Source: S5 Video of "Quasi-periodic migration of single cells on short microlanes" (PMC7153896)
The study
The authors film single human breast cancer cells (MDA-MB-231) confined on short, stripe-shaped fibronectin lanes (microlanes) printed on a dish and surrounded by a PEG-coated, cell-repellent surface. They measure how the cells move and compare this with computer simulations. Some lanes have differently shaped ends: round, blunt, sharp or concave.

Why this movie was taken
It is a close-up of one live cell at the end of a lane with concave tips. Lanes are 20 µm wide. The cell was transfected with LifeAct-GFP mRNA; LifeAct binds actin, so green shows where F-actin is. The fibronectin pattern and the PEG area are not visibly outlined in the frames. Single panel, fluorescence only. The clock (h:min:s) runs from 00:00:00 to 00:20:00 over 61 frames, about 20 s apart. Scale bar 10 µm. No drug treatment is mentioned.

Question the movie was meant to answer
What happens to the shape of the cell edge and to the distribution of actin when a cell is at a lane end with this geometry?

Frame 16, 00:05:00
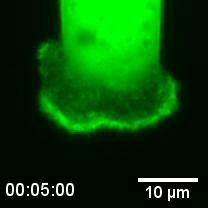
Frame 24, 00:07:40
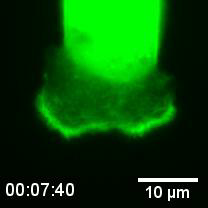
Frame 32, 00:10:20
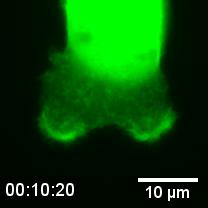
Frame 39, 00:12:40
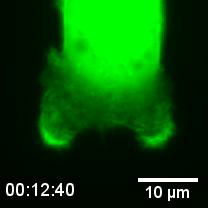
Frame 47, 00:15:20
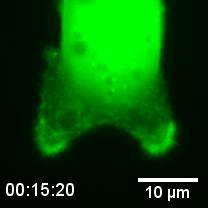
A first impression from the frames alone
The split starts at one sharp cusp, and rim loss then spreads sideways. Frames show that the central edge does not sink evenly. At 8:00-8:20 it has a narrow V-shaped cusp while LifeAct rim remains on both of its sides. By 9:00 the rim gap is several micrometres wide, and from 10:40 it extends onto the inner sides of the lobes. Known: tension alone tends to round a free edge, so a cusp suggests a local event. Inference: a small failure of grip or of branched-actin assembly may start at one point and spread along the rim as a front. The notes describe a pinch but not point initiation followed by sideways spread. A fold of membrane or a last small adhesion at the cusp could give the same shape.

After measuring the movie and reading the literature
Cell front splits first at lane midline
In one filmed cell at a lane end with a hollow cut into it, the bright actin edge failed first at a small notch near the lane midline, then opened within about a minute and after that widened slowly, rather than unzipping steadily from a point.

One event in one cell is all there is, and one test went against my reading, so the claim is narrow.

A breast cancer cell on a fibronectin lane reaches an end with a semicircle of repellent PEG cut into it. Its front, lined with a bright LifeAct rim, splits into two lobes. The first reader said that the split begins at a sharp cusp and that rim loss then spreads sideways.

The point start is real in this event. The central rim stays near 173 ± 22 grey levels through frame 18; a lasting gap 1 µm wide appears at x=109-114 px in frame 25 with a notch 0.6-0.7 µm deep. It is the earliest site in 9 of 9 measurement settings, which are re-measurements, not replicates.

A steady front is not shown. The gap runs 1, 2, 5.3, 7 and 8 µm in frames 25-29. The right side goes in order; 2.5 µm on the left goes within about a frame at most settings, less cleanly with a thin band. Widening then slows to about 0.75 µm/min per side.

A cusp is not enough: of three notch episodes only the last lost its rim.

The first loss lies at the lane midline, by the cell body and by the apex drawn in Fig 7d (read by eye), where the edge hung about 2 µm over PEG. I therefore think that the lane end sets roughly where the front fails and edge fluctuation sets when. But contact order does not explain the timing: at the Fig 7d centre it adds nothing beyond distance from the midline, and the left side, overhung later, failed earlier. A shallower notch at the same place, already over PEG, had kept its rim, and the centre waited about 20 frames. I lowered this explanation to about 0.55 and raised a short-range cooperative collapse to about 0.2. Adhesion was not imaged, so its role is inferred from the paper.

The paper reports the split, the mid-edge quenching and retraction over PEG; Fig 7d samples every 5 min, and Figs 5 and 6 and the supplements opened add no edge timing. No other movie repeats a concave approach; the sharp-tip cell does not split for good. Related papers cover protrusion over gaps, concave edges and lamellipodium collapse or lateral waves. What is left as new is the timing detail of a reported event in one cell; contour kymographs of more cells with paxillin at 1-2 s would decide.

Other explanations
1) A self-propagating or short-range cooperative failure along the rim (first reader). For: focal start; right side ordered 24.3 to 27.0 over 2 µm; contact order does not explain left-right timing; the paper's model couples protrusions within a signalling radius. Against: the left block goes almost at once and spread then slows to about 0.75 µm/min. About 0.2. 
2) Ordinary protrusion-retraction cycling that happened to fall at the midline. For: notches and dim spots come and go in frames 1-20. Against: this loss is lasting and near the midline. About 0.12 as sole cause. 
3) Concave edge shape itself lowers branched actin. For: fewer lamellipodia at concave edges in epithelial sheets. Against: two earlier notch episodes kept their rim. About 0.10; not separable from adhesion at the scale of the whole arc. 
4) Membrane fold or last adhesion at the cusp: no membrane or adhesion channel, not testable. 
5) Imaging artefact: lobes stay bright while the centre dims, equally deep notches read 141-161. Under 0.03.

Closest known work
Nearest: the source, PMC7153896 (opened by passages): same split, same mid-edge quenching, same PEG explanation. Left as new: only the timing and place of the opening in one cell. 
PMC7511357 (opened by passages): protrusion across PEG gaps in fibronectin; branched actin needs nearby nascent adhesions; no concave-arc split in the passages. 
PMC3914813 (opened by passages): lamellipodium formation and collapse, and a review of lateral edge waves and bulges splitting and travelling along the edge; no pattern. 
PMC12527913 (opened by passages): fewer lamellipodia at concave than convex edges, epithelial sheets. 
PMC10482382 (opened by passages): model and MDCK colonies, actin cables at concave fronts. 
PMC3305346 (opened by passages): edge curvature waves in Dictyostelium, about 35 µm/min off surfaces. 
PMC4766498, PMC8942371, PMC7380942: search openings only.

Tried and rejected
Order of PEG contact as the timer of loss: failed at the arc centre given by Fig 7d. Steady front from a point: not supported on the left, though a thin band weakens the simultaneity. Cusp as a specific trigger: two earlier notch episodes kept their rim. Dimming before retraction: frame 24 is dimmer before the edge moves, but frames 19-20 were as dim and recovered, so not resolved at 20 s. Rim minus interior was spoiled by the bright cell body. Sharp-tip kymographs were noisy because of ruffles. Fig 7d was registered by eye. Not possible here: other cells on concave tips, 1-2 s imaging, paxillin or Arp2/3.

